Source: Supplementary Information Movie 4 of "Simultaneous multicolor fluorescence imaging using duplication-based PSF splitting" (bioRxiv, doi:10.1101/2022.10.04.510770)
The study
The authors built an optical add-on, the Circulator, that splits the light of each fluorophore into copies (lobes) of its normal spot on the camera. The relative position of the lobes encodes the emission colour, so three dyes can be recorded at once on one camera. They test it on several samples, including live cells.

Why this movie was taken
It belongs to the tracking of the membrane receptor FcεRI on live RBL-2H3 cells at room temperature. Anti-DNP IgE, which binds FcεRI, carries AF488, CF568 or CF640R and was added at low concentration. The image is a single greyscale panel: grey level is fluorescence, not colour. By design, one dye gives two lobes, and differently coloured dyes at one place give three or four, so one spot is not necessarily one molecule. Cells were filmed before or after adding the crosslinker DNP-BSA; which applies here is not stated. Frame interval is not given; camera pixels were 108.3 nm, but the movie may be rescaled.

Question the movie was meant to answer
Can individual labelled IgE be seen on a live cell with this device, and how do the spots behave over time?

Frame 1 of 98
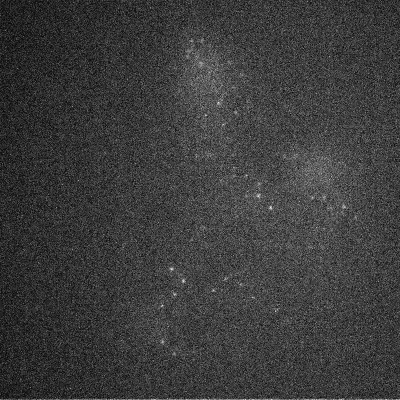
RBL-2H3 cells are a mast-cell line carrying the high-affinity IgE receptor FcεRI, whose α chain holds IgE so tightly that the dye on the antibody effectively reports the receptor. From other work, IgE-loaded receptors without antigen mostly diffuse in the plasma membrane and signal little. Multivalent DNP-BSA bridges neighbouring IgEs, and the clustered receptors slow down, are phosphorylated by Lyn, recruit Syk, and can trigger degranulation and internalisation (PMC12687437). The experiment asks whether single receptors can be followed and, using dye identity, whether different ones travel together.

Here only a small fraction of receptors is labelled, so a few dozen mostly dim spots stand apart on otherwise unmarked membrane. Many pair into twins of fixed geometry: some lie along one diagonal, some along the opposite one, and some side by side, as under the right-hand hazy body. Each twin is therefore probably one labelled IgE site split into two lobes, not a receptor dimer, and three orientations fit three dyes. Broad hazes near some puncta probably come from cell bodies, through autofluorescence or out-of-focus IgE, though no cell edge is resolved. A single frame cannot show mobility, so whether these receptors are free or crosslinked remains open.

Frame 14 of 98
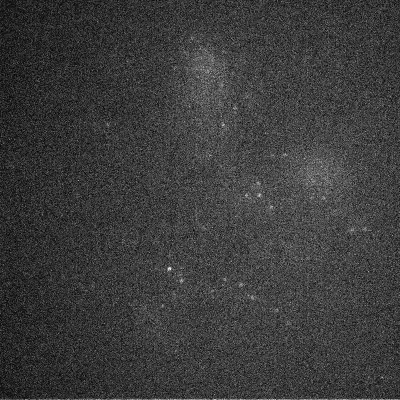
The labelled IgE now splits into slow and mobile sites. Several twins, including the four-spot group between the two hazy bodies, hardly move over 13 frames, so those receptors are probably confined, clustered or immobile, or their IgE may be stuck to glass. Beside the right-hand haze, one side-by-side twin creeps away from it by about one lobe spacing, both lobes together while its neighbours stay put. That rules out stage drift and fits one receptor site moving in the membrane.

Other side-by-side twins appear only briefly, which could be fast diffusion, IgE passing through focus, or blinking. The bright lower-left twin dims to about a third in frames 7 and 8, then recovers almost in place, favouring reversible dye states or brief defocus over loss; several upper puncta fade, perhaps by bleaching. The four-spot group has two matched left-hand lobes and two matched, brighter right-hand ones, as expected of two oppositely tilted twins. It could be two differently coloured IgEs at one place, but stillness alone cannot show crosslinking.

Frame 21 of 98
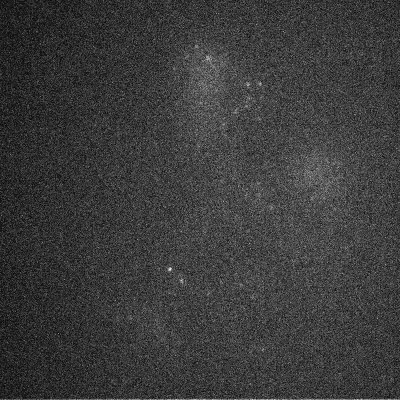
The set of visible receptors turns over while the sites that persist barely move. The brightest lower-left IgE twin dims, then brightens again in exactly the same place, which supports blinking of a nearly immobile label. The four-spot group and the twins below it also hold position, but are almost lost by the end. Since the lower-left twin stays bright, this is probably local bleaching or dark states rather than a whole-field focus change.

New sites arise mostly at the upper hazy body. A side-by-side twin appears beside it abruptly and then stays put for several frames, while a diagonal twin emerges over the haze later. IgE could be binding there, diffusing into focus or leaving a dark state; no incoming track distinguishes these. The creeping twin to the right disappears without a visible exit, so its motion cannot be followed further. These short, interrupted tracks still cannot show antigen crosslinking.

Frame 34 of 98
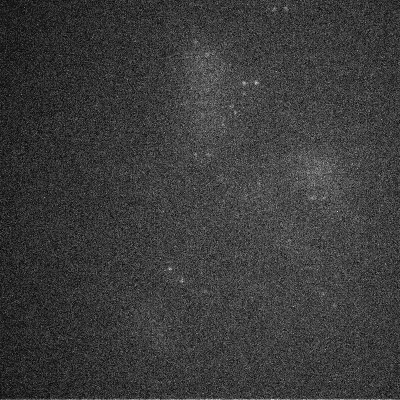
Labelled IgE-receptor sites beside the upper cell body now shift while others stay fixed, which suggests slow or hindered receptors in a live membrane. The bright side-by-side twin there moves toward the body by about 0.4 of a lobe spacing by frame 28, then hovers. A diagonal twin just below it moves farther, up by about half its spacing by frame 30, and the diagonal twin over the haze wobbles by less. The lower-left twin stays fixed, so stage drift cannot explain these movements.

The four-spot group between the bodies keeps its place but stays at roughly a third to a half of its first brightness. Its upper lobe is the first to become hard to see, while the down-tilted twin persists faintly. That slow, lasting decline favours bleaching of one or more of its dyes over a brief focus change. Lasting co-motion, the stronger sign of crosslinking, is not shown.

New side-by-side twins light up beyond the upper cell body and, from about frame 32, just below it, then stay nearly put. The one under the right-hand body remains dim in its old place. Another, far below, is bright only briefly, perhaps IgE touching down or blinking.

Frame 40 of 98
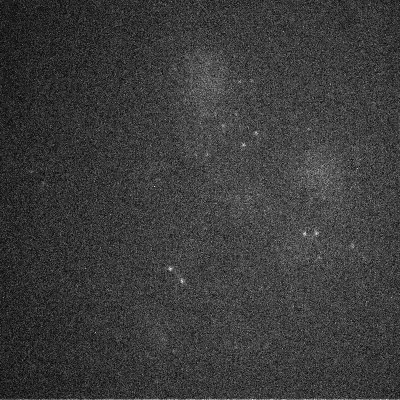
New labelled receptor sites switch on and then stay almost local, so visible turnover again outpaces movement. A twin tilted up to the right emerges between the two hazy bodies around frame 37 and stays lit, its lobes shifting together by up to half a lobe spacing, back and forth. The lower-left twin stays fixed, so this looks like one receptor site jiggling in the membrane, though four frames cannot separate confinement from slow free diffusion.

Below the right-hand body, a side-by-side twin goes from faint to bright within one frame and then barely shifts. IgE landing, coming into focus or leaving a dark state would all fit. The similar twin above it fades at about this time, but one of its lobes seems to linger as the new pair appears, so a jump between the two places is less likely.

The side-by-side twin by the upper body dims while drifting slightly toward it, perhaps through bleaching or defocus. No lasting co-motion of differently oriented twins appears, so crosslinking remains undemonstrated.

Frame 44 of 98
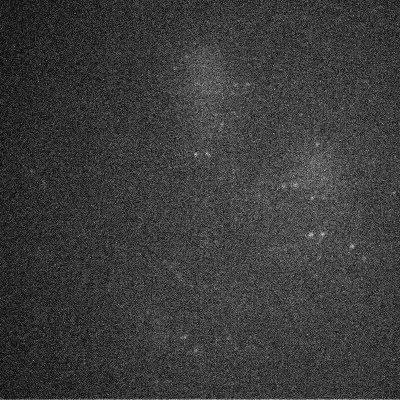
One labelled IgE-receptor site now travels, while others stay put. The bright side-by-side twin below the right-hand body, which I described as barely shifting, creeps outward by about half a lobe spacing, both lobes together and mostly between frames 41 and 43. The diagonal twin just beyond it and the side-by-side twin below the upper body hold position, so this is not stage drift. It is probably slow or hindered receptor diffusion, though five frames cannot rule out directed motion. The faint twin beside the upper body also moves a little further toward it.

The lower-left twin, fixed until now, dims over about three frames and is nearly lost by frame 44; the up-tilted twin between the bodies fades in place too. Bleaching, a dark state or local defocus could each do this, and the lower-left label has recovered before. New twins appear below it and at the right-hand body without traceable arrivals. No differently oriented twins move together, so crosslinking is still not shown.

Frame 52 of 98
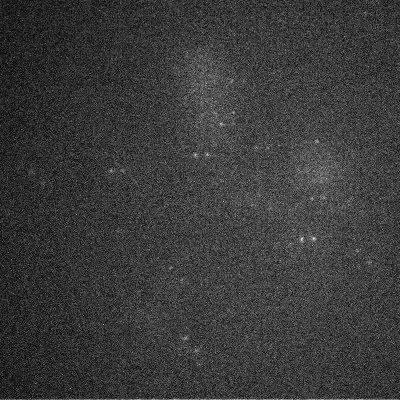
Receptor mobility in this membrane now looks graded rather than simply on or off. The side-by-side twin below the right-hand body, already creeping, shifts over most of a lobe spacing, now mainly sideways toward the lower left, in small steps after frame 45 with both lobes together. The diagonal twin beyond it, which I called stationary, edges the opposite way sideways by about a third of its spacing. The dim twin beside the upper body keeps creeping toward that body, by about another third of a lobe spacing. The twin below the upper body stays fixed throughout, so neither stage drift nor a shared membrane flow explains these paths. They fit slow, independent receptor diffusion, though the steady headings over few frames cannot exclude transport or a moving cell edge.

At the lower flank of the upper body, an up-tilted twin brightens in place, peaks near frame 47 and persists dimmer, so it is probably a hindered receptor. The lower-left label reappears faintly at its old site, so its earlier loss was not wholly permanent bleaching. A twin far below flashes only in frames 45 and 46, perhaps brief IgE contact. No differently oriented twins travel together.

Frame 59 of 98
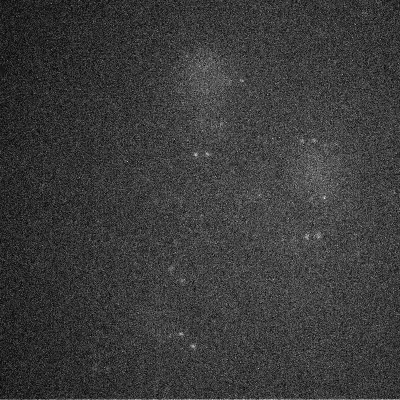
Receptor motion now looks more like a random walk than transport. The side-by-side twin below the right-hand body stops its drift toward the lower left, dips slightly, then from about frame 55 backtracks up and to the right by nearly half a lobe spacing, both lobes together. That reversal weakens the steady-transport and moving-edge readings I left open at frame 52, and fits slow, hindered diffusion.

The lowest tilted twin edges up and left by about a third of its spacing, mostly before frame 56. The twins below and beside the upper body hold their sites, so each receptor probably meets its own local hindrance.

Label turnover continues in place. A side-by-side twin between the bodies peaks at frame 53 and is gone by 57, and the up-tilted twin at the upper body's lower flank fades, probably through dark states, bleaching or lost focus. At the right-hand body's upper edge, a pair appears in frame 59, but faint, broken earlier signals leave its history unclear. No differently oriented twins travel together.

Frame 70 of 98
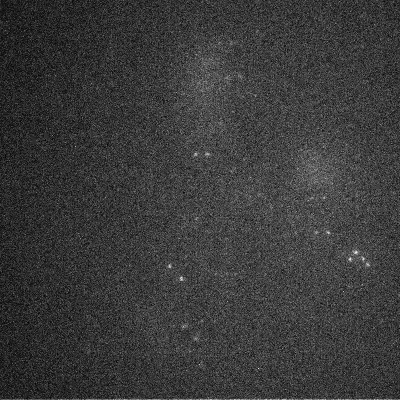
Receptor diffusion near the right-hand body continues, and a second label briefly lights up beside another. The side-by-side twin below this body slips back slightly by frame 61, then moves stepwise to the right and a little upward by about one lobe spacing, both lobes together. The twin below the upper body stays fixed, so this is local receptor motion. Its backward and forward steps still fit a hindered random walk, though the latest run is fairly persistent.

Beyond it, the diagonal twin followed since about frame 40, dim in the last interval, brightens sharply at frame 60 where it was last seen and then wobbles. A faint spot beside its upper lobe brightens and dims with it, so some of that dye's light leaking into a third lobe explains it at least as well as a second label. A side-by-side twin overlaps the group faintly in frame 69 and brightly in frame 70, making four spots. Its lobes lie most of a lobe spacing from that faint third position, so it is probably a separate neighbouring IgE; chance proximity is likely and co-motion is not shown.

At the right-hand body's upper edge, the pair from frame 59 slides left and down by about half a lobe spacing before fading. At lower left, a dim twin brightens almost in place by frame 68, favouring dark-state or focus recovery over a new arrival.

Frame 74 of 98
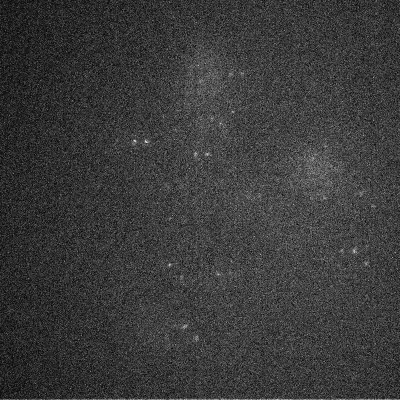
The label on the long-followed receptor below the right-hand body goes dark, ending that track. Its side-by-side twin is lost by frame 71 with no visible exit, so bleaching, a dark state or a fast step all remain possible. The second label in the four-spot group vanishes in the same frame while its diagonal neighbour stays, weakening the case for a stable pair.

That diagonal twin stays almost in place, dims by frame 72, then partly recovers. In frame 74 a faint spot appears beside its upper lobe, giving three spots, as if a side-by-side twin shared that lobe. Two differently coloured IgEs nearly at one place would fit, but one frame cannot separate this from a chance crossing.

Left of the upper body, a bright side-by-side twin switches on in frame 71 and then holds still, probably IgE captured by a hindered receptor, a recovered dye or a label stuck to glass. The twin below that body stays fixed. Crosslinking remains unproven.

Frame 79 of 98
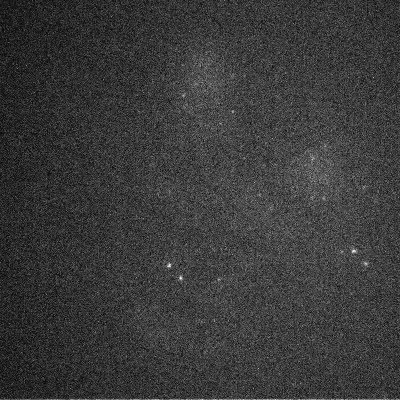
Two differently coloured labels now probably share one site below the right-hand body, strengthening the case I called a possible chance crossing. The three-spot pattern recurs nearly in place from frame 74 to 79, and its two twins dim independently. By frame 77 the diagonal twin's outer lobe is almost lost and the shared lobe falls to about its side-by-side partner's level; in frame 78 the diagonal twin is bright again. That fits two IgEs with one dye in a dark state, rather than one dye leaking into a third lobe, because leaked light should fade with its source. Proximity without travel could still mean crosslinked receptors, chance co-confinement or IgE aggregated on glass.

The twins left of and below the upper body both go from near-full brightness to nothing at frame 75. Such one-frame loss is expected when a single dye bleaches or enters a dark state; other labels persist, so focus was not lost everywhere. The lower-left twin brightens almost in place after frame 77. The lowest twin slips down and left by about half its spacing, then fades, consistent with diffusion ending in bleaching or defocus.

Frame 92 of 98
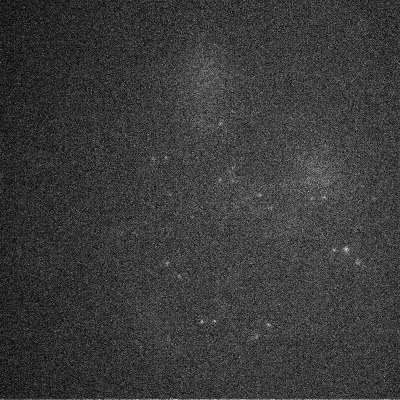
Two differently coloured IgE labels now move together below the right-hand body, the strongest sign so far of linked receptors. The side-by-side twin is dark in frame 81 while its diagonal partner stays visible, then relights at the shared lobe by frame 83 and becomes as bright as the diagonal one or brighter, again suggesting two dyes rather than leaked light. After frame 85 all three spots shift together, mostly sideways to the left and slightly upward, by about 0.6 of a lobe spacing, with no measurable change in the spacing between the two labels. Twins between the bodies and under the right-hand body hold position, excluding stage drift.

This travel weakens the stuck-to-glass reading I kept open at frame 79. Antigen-crosslinked receptors would fit: in RBL cells given a trivalent crosslinker, differently coloured IgE labels moved together as dimers and trimers (PMC3661486). So would a preformed IgE aggregate on one receptor, or two receptors in a shared moving membrane patch, and the run is short.

Elsewhere, labels switch in place: the lower-left twin loses more than half its light at frame 90, a faint side-by-side site farther down is brighter by frame 88, and an up-tilted twin seen at frame 83 recurs nearby at 92, favouring dark states or focus recovery.

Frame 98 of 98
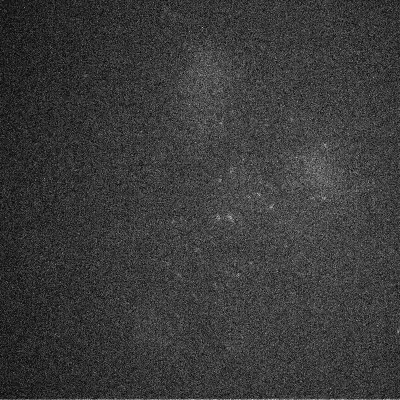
The linked pair of IgE labels below the right-hand body goes dark, ending the best co-motion track. All three spots stay almost in place through frame 94, the shared lobe bright at 93. Both twins then dim together: the side-by-side twin's outer lobe is nearly lost at frame 95, and the diagonal twin follows a frame later. Losses so close in time could be two dyes bleaching or entering dark states, or the whole site leaving focus, so they add little to the case for two labels. With no further travel, crosslinking is still only one explanation.

Between the bodies, another three-spot group appears in frames 92 to 94, a side-by-side and an up-tilted twin apparently sharing a lobe. The side-by-side twin is gone at 95 while the up-tilted one is still there at 98, so this is a second, weaker candidate. In frame 98 a new side-by-side twin lights up just below it, with no traceable arrival.

Elsewhere, a side-by-side twin at far left, faint from about frame 91, brightens in place at 95 and is gone in one step at 98. The lowest twins fade by 97, while the one under the right-hand body persists, arguing against complete focus loss. The movie thus shows individual labelled sites whose mobility ranges from fixed to slowly wandering, but not whether antigen caused it.

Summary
FcεRI holds IgE so tightly that a dye on the antibody should report the receptor. From other work, antigen-free receptors mostly diffuse, while antigen-crosslinked ones slow or stop and signal (PMC12687437). Here sparse labelled sites appear as lobe twins in three orientations, fitting three dyes, while the hazy, probable cell bodies stay put. Visible spots fall by about 40% by frame 40, then level off as labels come and go. Mobility falls into different ranges. The twins below the upper body and under the right-hand body do not move measurably. The lower-left site recurs with little shift in frames 1, 34, 52 and 74, creeping by about 0.4 of its spacing by the end. Others travel: the twin beside the upper body creeps toward it by over one and a half lobe spacings between frames 16 and about 70. One below the right-hand body creeps outward from frame 41, drifts toward the lower left to about 54, reverses, continues right to 70 and goes dark by 71, as expected of slow, hindered diffusion. Nearby, a diagonal twin followed from about frame 40 shares a lobe with a side-by-side twin from frame 74; the two shift together after 85 and fade between 94 and 97. This fits two linked IgEs, but signalling, degranulation and internalisation were not measured. Frame interval is unknown, so no speeds can be given.

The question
Partly. Discrete labelled sites are visible on or near the cells, and twins of consistent spacing are clear in frames 34, 52 and 74. Paired lobes moving together between frames 37 and 70 show that one site can be followed. Single IgE molecules are likely: one twin reaches full brightness in a single frame at 71 and is lost in one step at 75, and another is lost in one step at 98. Photons were not counted, an IgE may carry several dyes, and cell edges are unresolved, so some IgE could be on glass. Over time, some sites stay fixed, many blink or vanish, and several wander slowly. Frames 74 to 94 suggest two dyes at one site. The orientations are not assigned to named dyes, and antigen's effect cannot be judged without its status or a matched control.

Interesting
First, some sites persist or relight almost in place: a diagonal twin between the bodies, much dimmer after about frame 20, occupies the same place in frames 1 and 98, and the side-by-side twin under the right-hand body is there throughout. This could mean dye blinking, trapped receptors or IgE binding to adhesive spots. Persistence is fairly certain, its cause is not. IgE on cell-free glass, FcεRI-negative cells and a membrane marker would help.

Second, two labels co-move about 0.6 of a lobe spacing after frame 85 without measurable change in their separation. Crosslinked receptors, a preformed IgE aggregate or shared confinement could explain it. Bright diagonal twins can show a faint third lobe, probably leaked light, but here the third lobe at times outshines the diagonal twin's own and varies independently of it. I am fairly confident of two dyes, but not of crosslinking. Two-colour tracking before and after DNP-BSA, with monovalent hapten to compete, would test it.

Third, neighbouring sites differ in mobility: the mean squared displacement of the two fixed twins stays flat over 16 frames, while that of four travelling twins keeps growing. This excludes stage drift. I am confident of the difference; local actin barriers, different cluster sizes or glass adhesion are guesses. Longer calibrated tracks, actin disruption and fixed-cell localisation-error controls would test it.

